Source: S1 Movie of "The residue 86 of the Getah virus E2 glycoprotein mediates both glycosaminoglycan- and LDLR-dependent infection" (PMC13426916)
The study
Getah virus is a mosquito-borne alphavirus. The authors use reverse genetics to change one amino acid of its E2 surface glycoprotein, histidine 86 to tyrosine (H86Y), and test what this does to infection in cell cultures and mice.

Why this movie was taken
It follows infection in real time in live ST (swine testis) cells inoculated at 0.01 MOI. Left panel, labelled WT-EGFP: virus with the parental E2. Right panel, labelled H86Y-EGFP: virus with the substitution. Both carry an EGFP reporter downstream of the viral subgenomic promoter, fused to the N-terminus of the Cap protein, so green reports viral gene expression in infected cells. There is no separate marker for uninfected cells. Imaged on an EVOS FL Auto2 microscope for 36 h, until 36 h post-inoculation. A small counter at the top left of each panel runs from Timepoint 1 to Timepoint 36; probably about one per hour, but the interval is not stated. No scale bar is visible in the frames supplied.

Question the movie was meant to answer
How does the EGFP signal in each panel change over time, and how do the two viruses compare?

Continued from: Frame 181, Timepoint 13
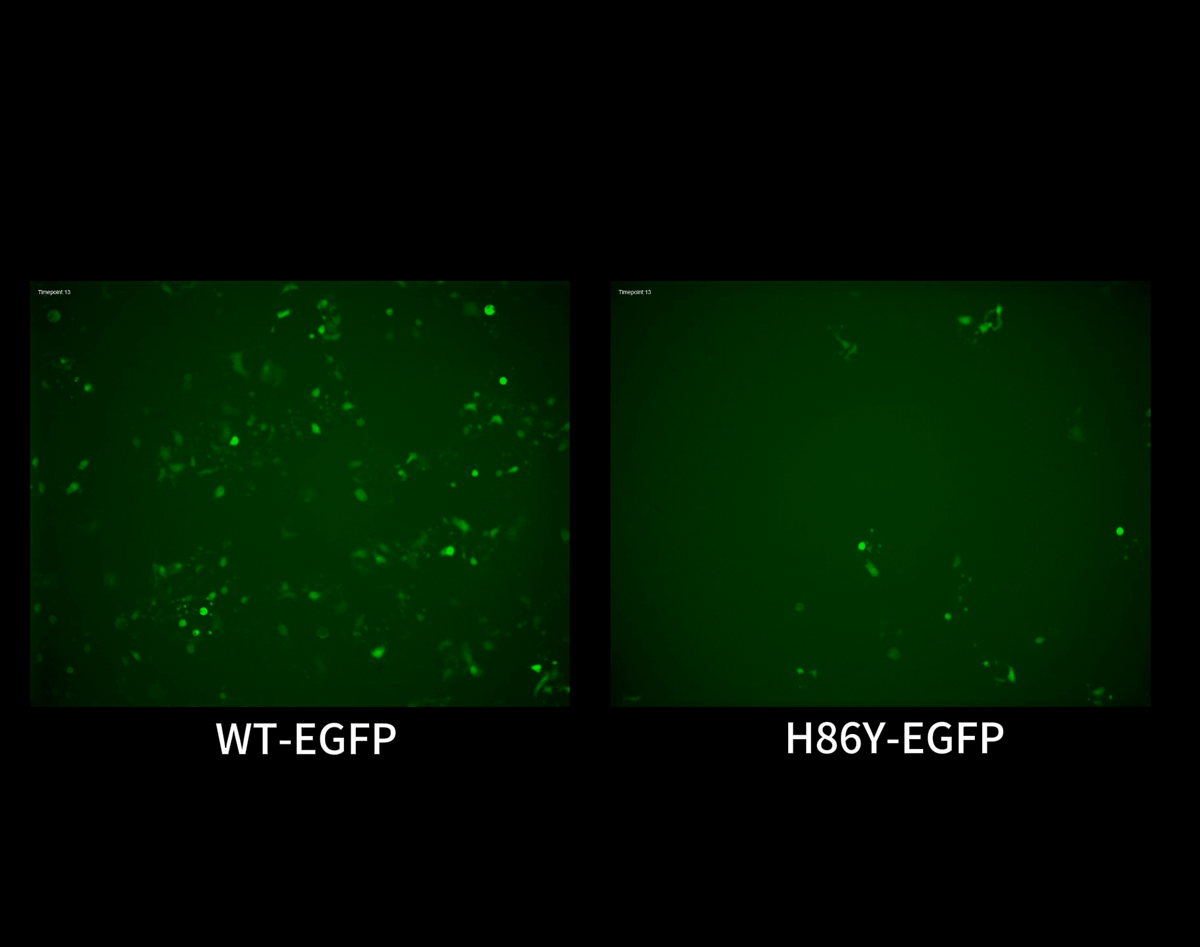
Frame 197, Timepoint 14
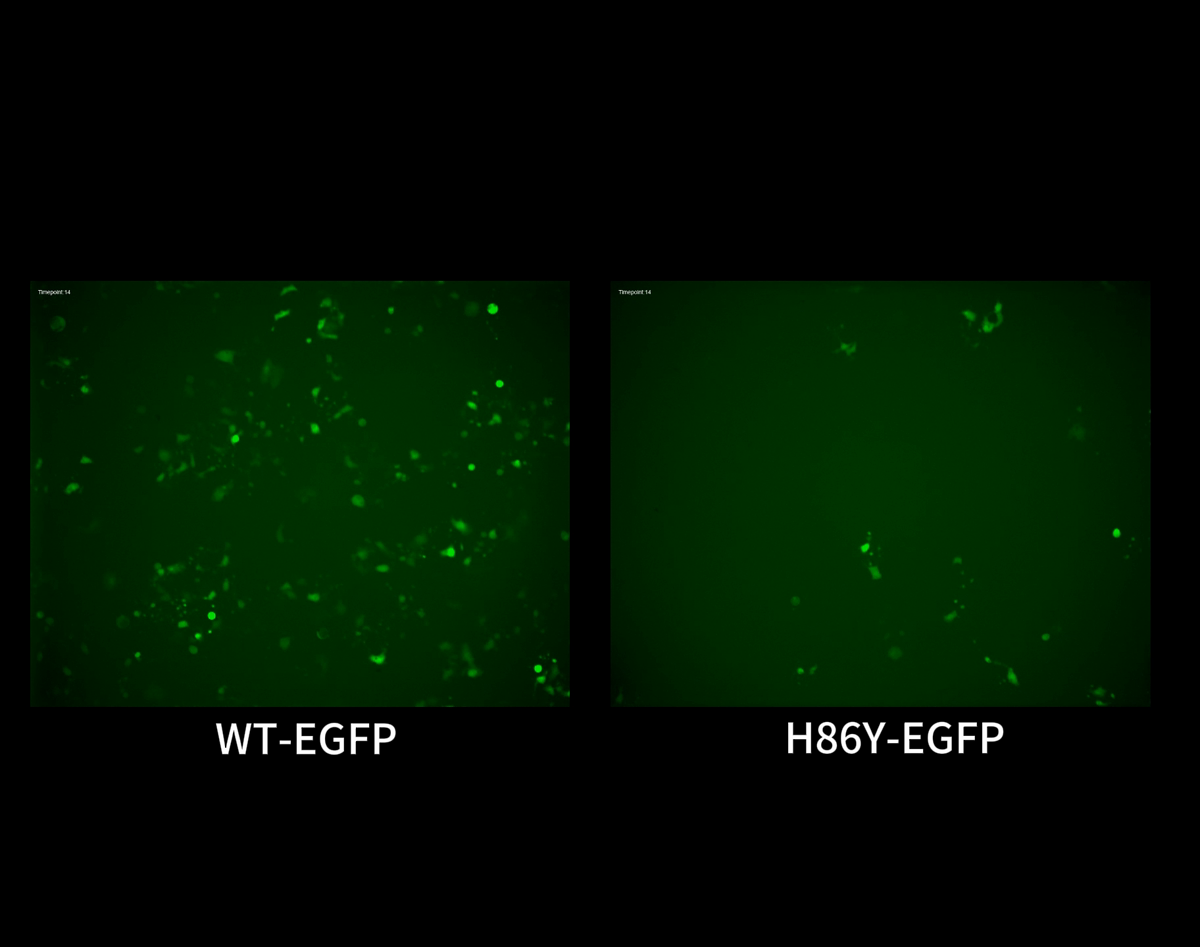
WT infection spends this interval mainly reshaping cells that already make Cap-EGFP, with no clear rise in their number. In the lower right corner, the irregular bright cell becomes a compact sphere with small bright bodies around it, while the branched signal beside it breaks up into patches. This could be cytopathic rounding with blebbing or fragmentation, but separate small cells could look similar. The forked mid-right cell also draws in, whereas a cell in the upper centre stretches into a spindle, so contraction is not uniform. An oval left of centre turns dim and diffuse, which could mean spreading, protein leakage or a shift in focus.

H86Y-infected cells remodel in the same ways without obvious recruitment. The branched cell in the upper group retracts its processes, and the compact central cell becomes irregular, with small bodies still beside it. Their persistence keeps blebbing possible, but that cell's rounding was reversible. The difference between the viruses is still how many cells express, not how expressing cells behave.

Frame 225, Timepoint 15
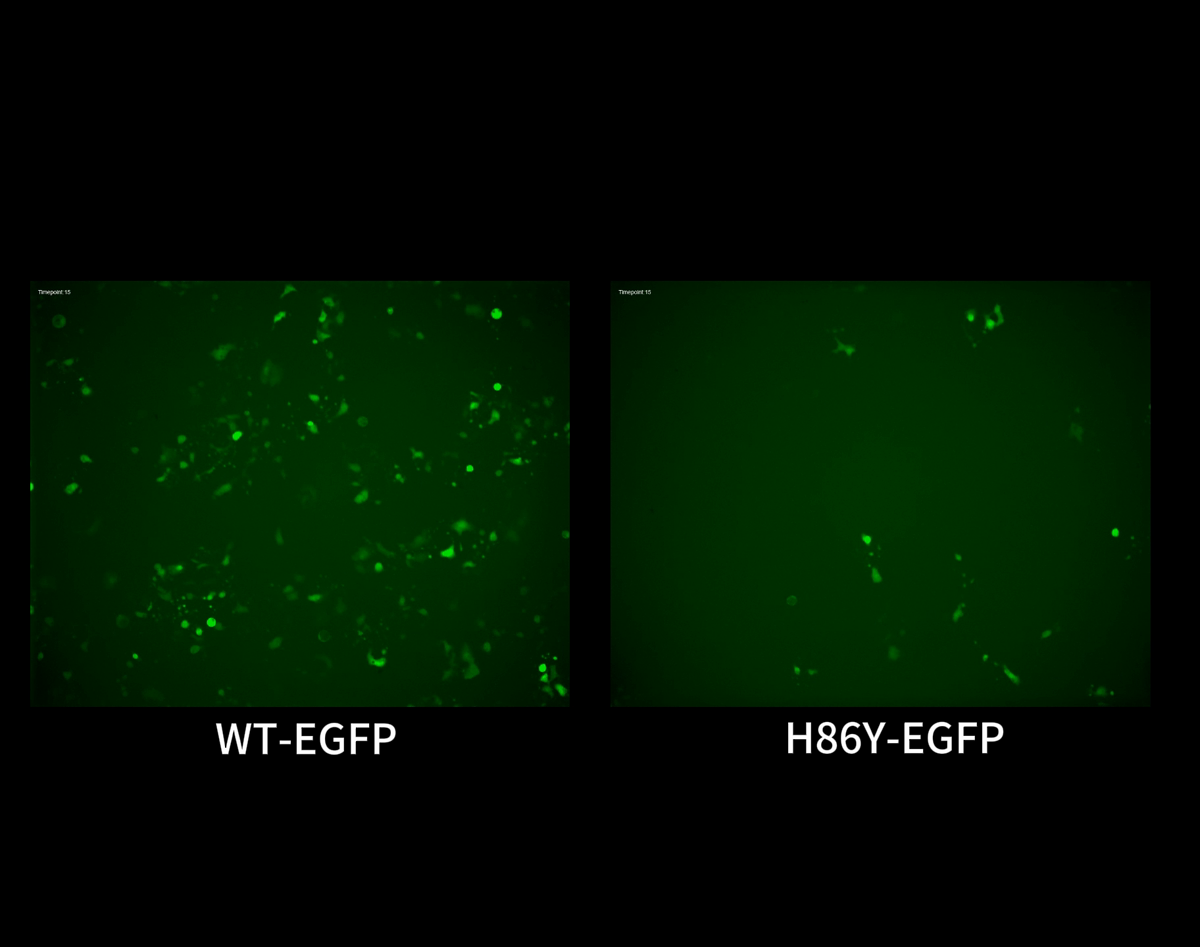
WT infection again changes mainly in cell shape, with only modest recruitment, and contraction and spreading now occur side by side. In the central-right cluster, a flat oval cell draws into a compact, brighter body. Low in the right half, a small compact cell gives way to a broad, dim, angular one, probably because it spread and thinned its Cap-EGFP. A bright body at the left edge could be newly expressing or could have moved into view.

In the lower right corner, the patches beside the sphere become larger, brighter and angular, so the fragmentation I suggested looks less likely than separate attached cells. Several other round WT cells persist without being lost, so death remains unproven.

H86Y gains no clear new positives. Its lower central cell becomes more compact and brighter, one upper-group cell draws in, and a lower-right cell stretches into a spindle. These cells stay active, while the gap in positive-cell number persists.

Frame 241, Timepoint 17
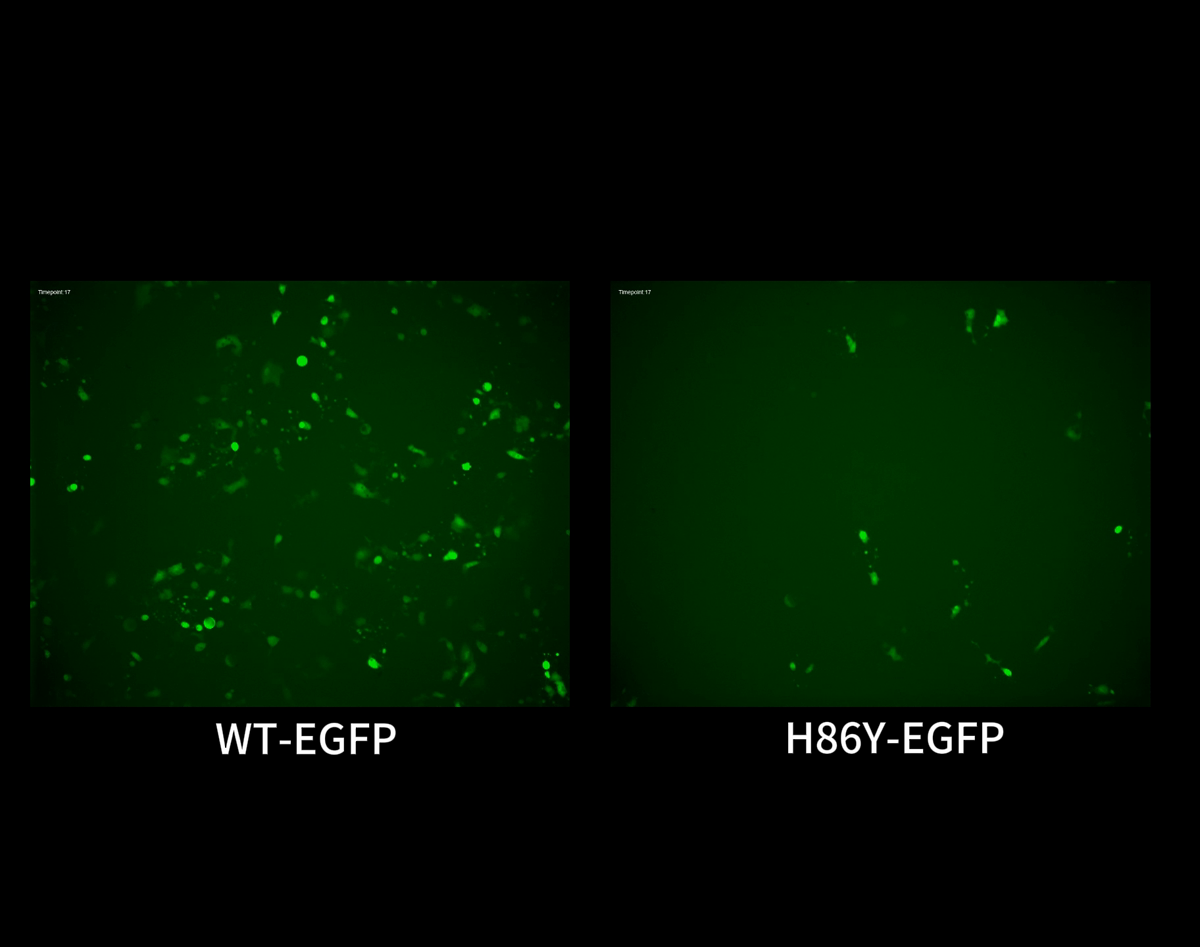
At least one heavily infected WT cell now appears to have lost its attachment, the strongest hint of cytopathic effect so far. The bright round cell near the upper right disappears by Timepoint 16, while a sphere matching it closely in diameter and total signal appears in the upper centre, where no positive cell was visible, and stays through 17. Cap-EGFP is unlikely to build up that fast, so the sphere probably drifted in. The match makes it likely to be the same cell resettled, but the two cannot be linked, and detachment during mitosis remains possible.

Attached WT cells still diverge: the low crescent-shaped cell and an irregular upper-right cell compact, a mid-field pair spreads, and a smooth round cell above the central-right cluster becomes lumpy, perhaps blebbing. The brightest cell within that cluster stays angular. Recruitment is modest.

H86Y gains no convincing positives. Its lower-right elongated cell draws its body in, leaving a thin tail, while a neighbour stretches further. Its established cells remain in place, so spread is still scarcely visible.

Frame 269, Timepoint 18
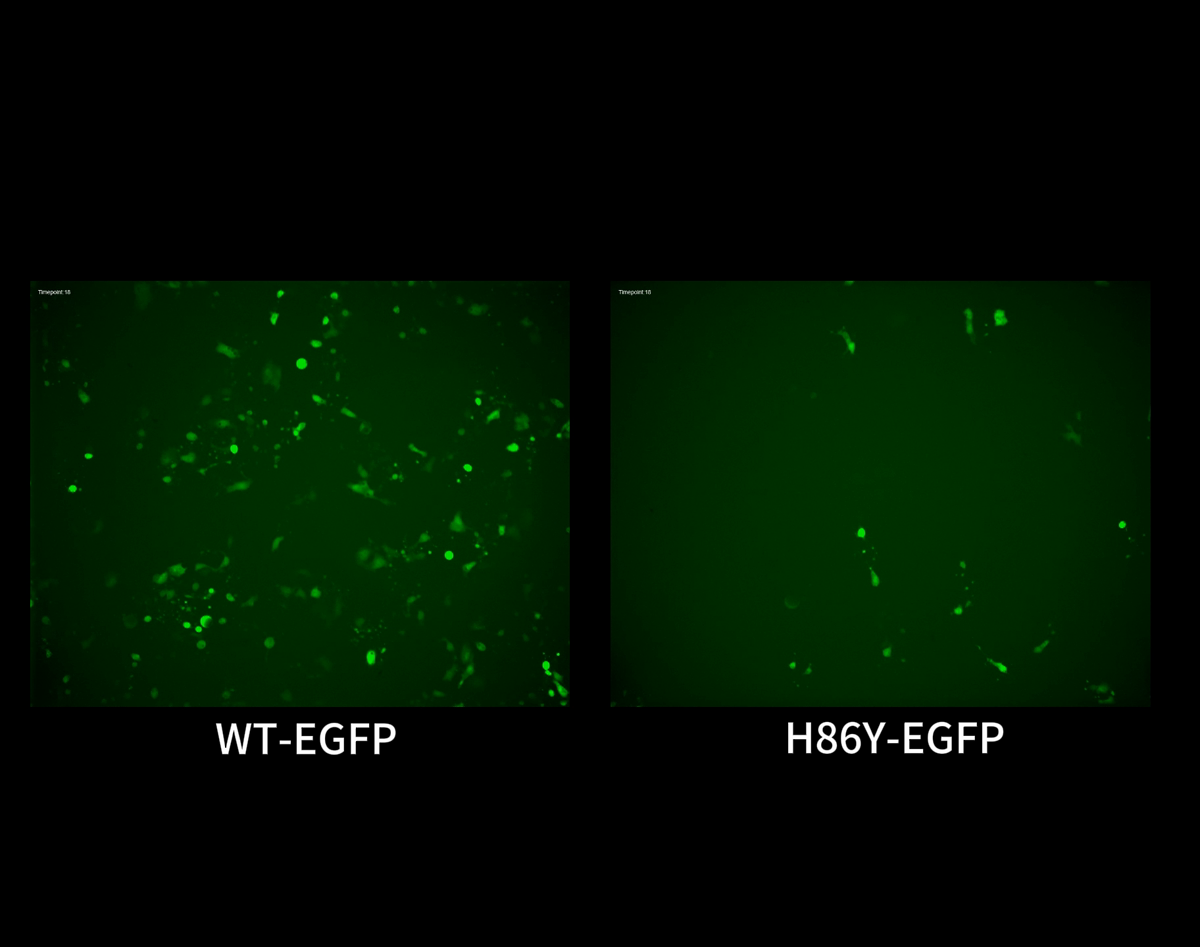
WT-infected cells continue to round and spread in parallel, with little clear recruitment, and another may have been lost. The brightest round cell of the upper-right group disappears at Timepoint 18 while its smaller neighbour stays; detachment is plausible, but it could have moved or spread until its Cap-EGFP became too dilute to recognise. The compact body at the left edge also disappears, perhaps simply by leaving the field. In the lower left cluster, a round cell that had already dimmed on one side becomes a bright crescent around a larger dark space, as a growing vacuole or a bleb excluding Cap-EGFP could produce.

The lumpy cell above the central-right cluster becomes smooth again, so my blebbing suggestion did not mark terminal fragmentation; its lumps were probably reversible surface activity. Within the cluster, the angular bright cell draws into a smooth sphere, and a compact cell beside it gives way to a dim, broad signal, consistent with respreading or leakage. In mid-field a cell extends a thin process, so some strongly expressing cells still adhere and move.

H86Y gains no convincing positives. A diffuse lower cell compacts and a nearby spindle shortens, but its infection remains confined to few, persistent sites.

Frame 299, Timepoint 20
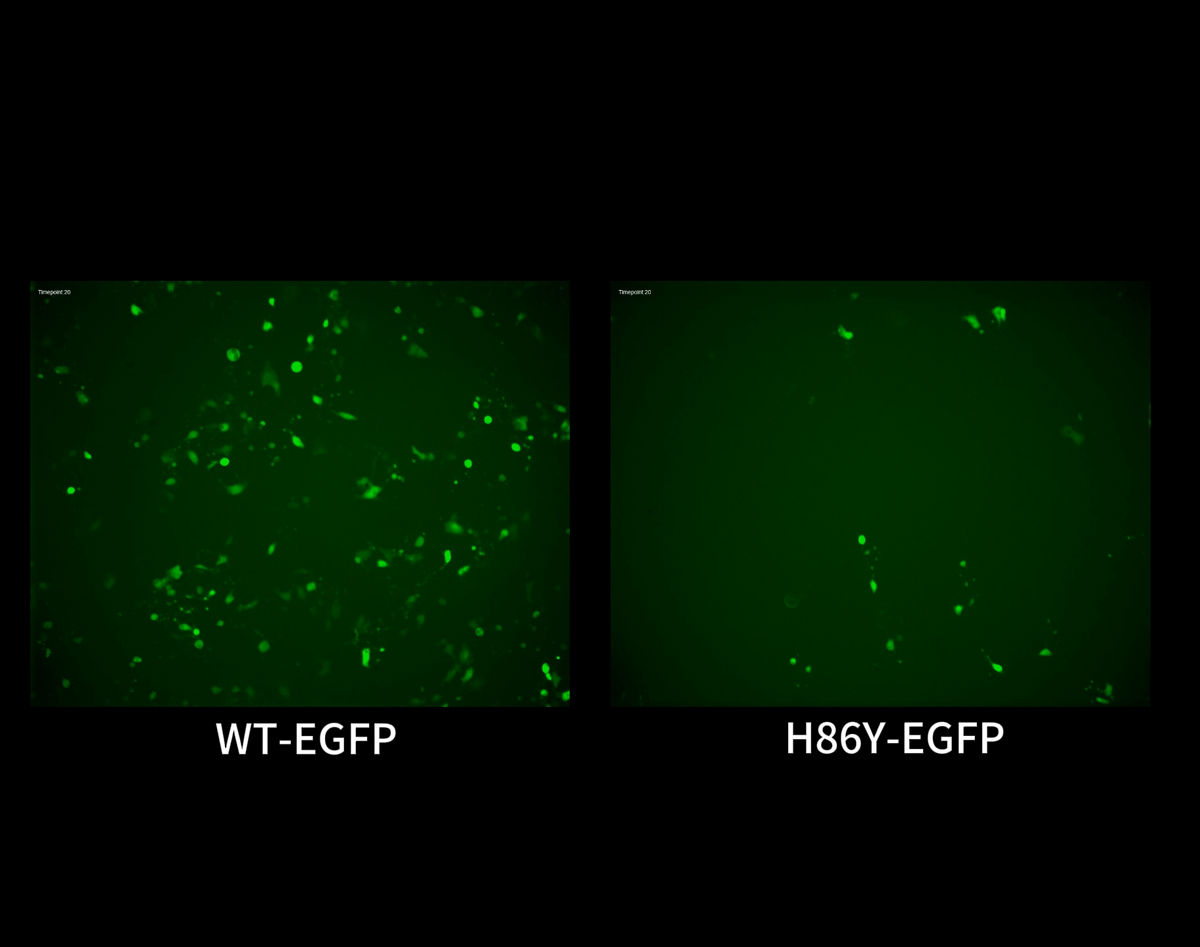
Infection now seems to be costing both populations some of their positive cells, while many others stay attached and active. The compact, bright H86Y cell near the right edge remains through Timepoint 19 but is gone at 20, leaving only faint specks; detachment is likely, though migration is possible. My description of H86Y sites as persistent therefore no longer holds for all. With no clear recruitment to replace it, the H86Y count slips slightly, while two spindle cells contract.

In WT, a large, bright crescent-shaped cell in the lower left cluster disappears by Timepoint 19, and a dim, ring-like round cell in mid-field vanishes at 20, perhaps after leaking Cap-EGFP. An oval upper-centre cell rounds up with dark gaps in its signal, possibly vacuoles. Yet the smooth sphere in the central-right cluster elongates again and trails a thin process, confirming that rounding can be reversible. A few brighter WT positives, one in the upper left, keep numbers roughly stable.

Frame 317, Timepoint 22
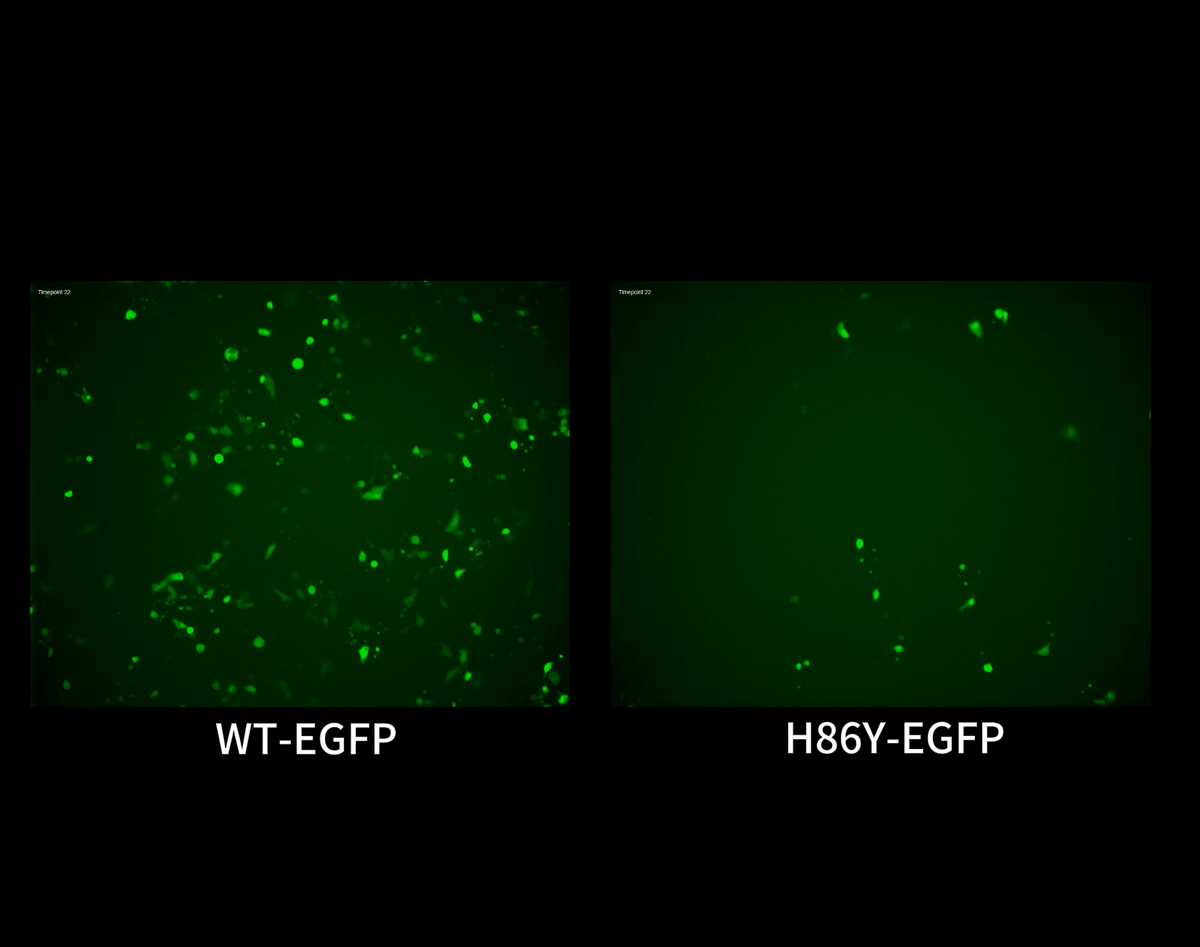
WT infection remains in a plateau in which changes in already-positive cells outweigh clear recruitment. In the upper centre, a broad, dim cell narrows into a spindle by Timepoint 22, while a compact bright body appears at its tip at 21 and persists. The cell may be gathering its Cap-EGFP there as it contracts, or a newly expressing neighbour may lie against it. A nearby spindle shortens to a compact body with a thin tail, and a mid-field cell loses its two processes, so adhesion is being withdrawn. Two round cells in the central-right cluster become oval again.

The upper-centre sphere and the gapped round cell beside it persist. Retained Cap-EGFP suggests neither has ruptured, and the lasting gaps favour vacuoles or other internal structures over a passing focus effect.

H86Y gains little: a dim body shows at its right edge only at 21, and one very faint patch between its upper groups strengthens by 22, perhaps a cell just starting to express. Its tailed lower-right cell rounds up while a neighbour elongates and another spreads. Infected cells thus remain active, with spread hardly visible; progeny release or entry could be limiting, but antiviral responses or dose could contribute.

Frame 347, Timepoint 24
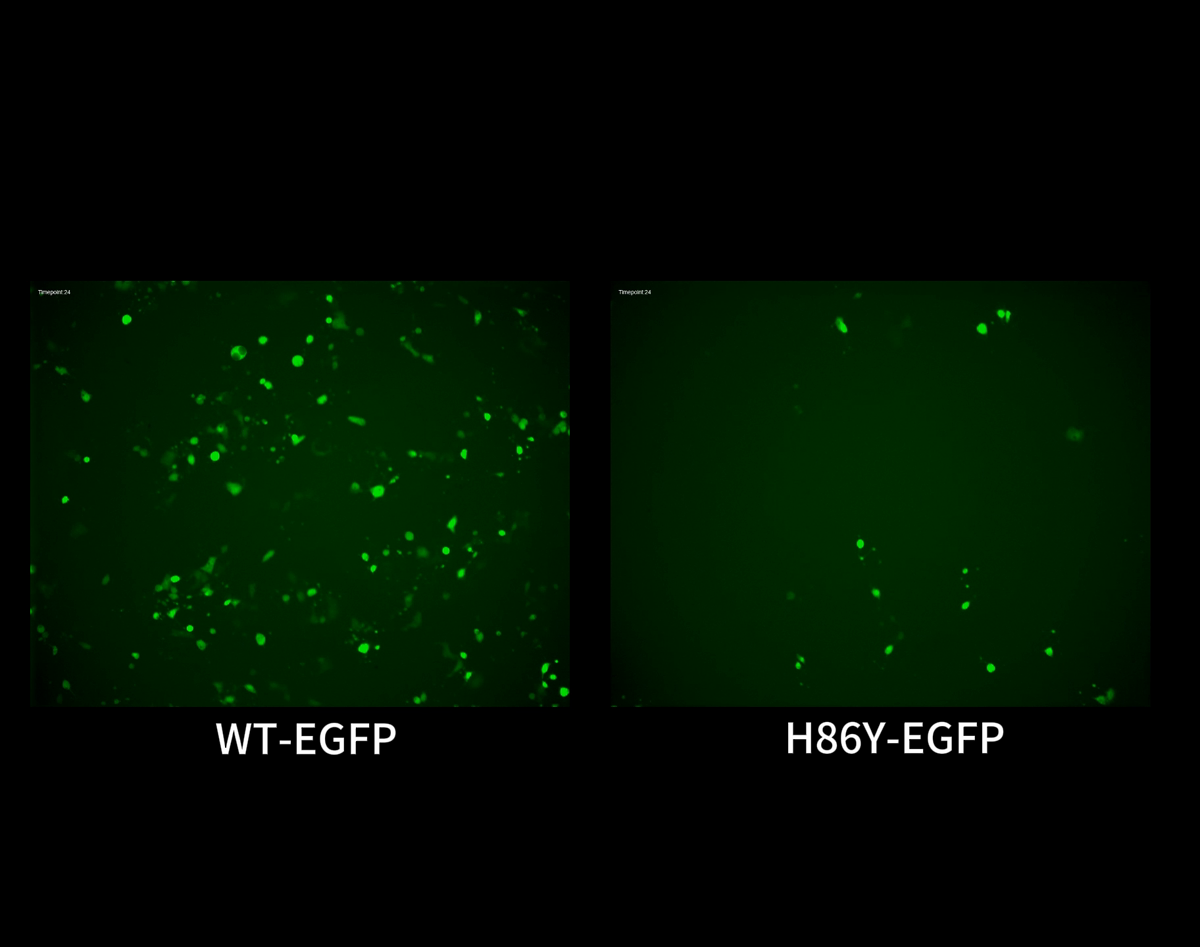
Contraction now outweighs spreading in both populations, which suggests that infected cells are losing adhesion, though earlier rounding has reversed. In WT, the broad, angular mid-field cell draws into a bright, compact body by Timepoint 23 and is smoother at 24, and a dim, spread cell in the central-right cluster contracts by 24. Their brightening probably reflects the same Cap-EGFP gathered into a thicker cell more than new synthesis. Not every cell follows: an upper-centre oval stretches into a spindle at 23, then shortens.

The narrow upper-centre cell collapses by 24 into a compact body beside the bright one at its tip. Two distinct bodies favour a separate neighbour over my idea that Cap-EGFP was gathering at the tip, though fragmentation could look similar. The gapped cell and large sphere still retain their signal.

H86Y cells contract too: a spread lower-right cell and a diffuse upper one compact at 23, and an elongated neighbour follows at 24. No new positives appear, so the few established infections change shape much as WT ones do without visible spread.

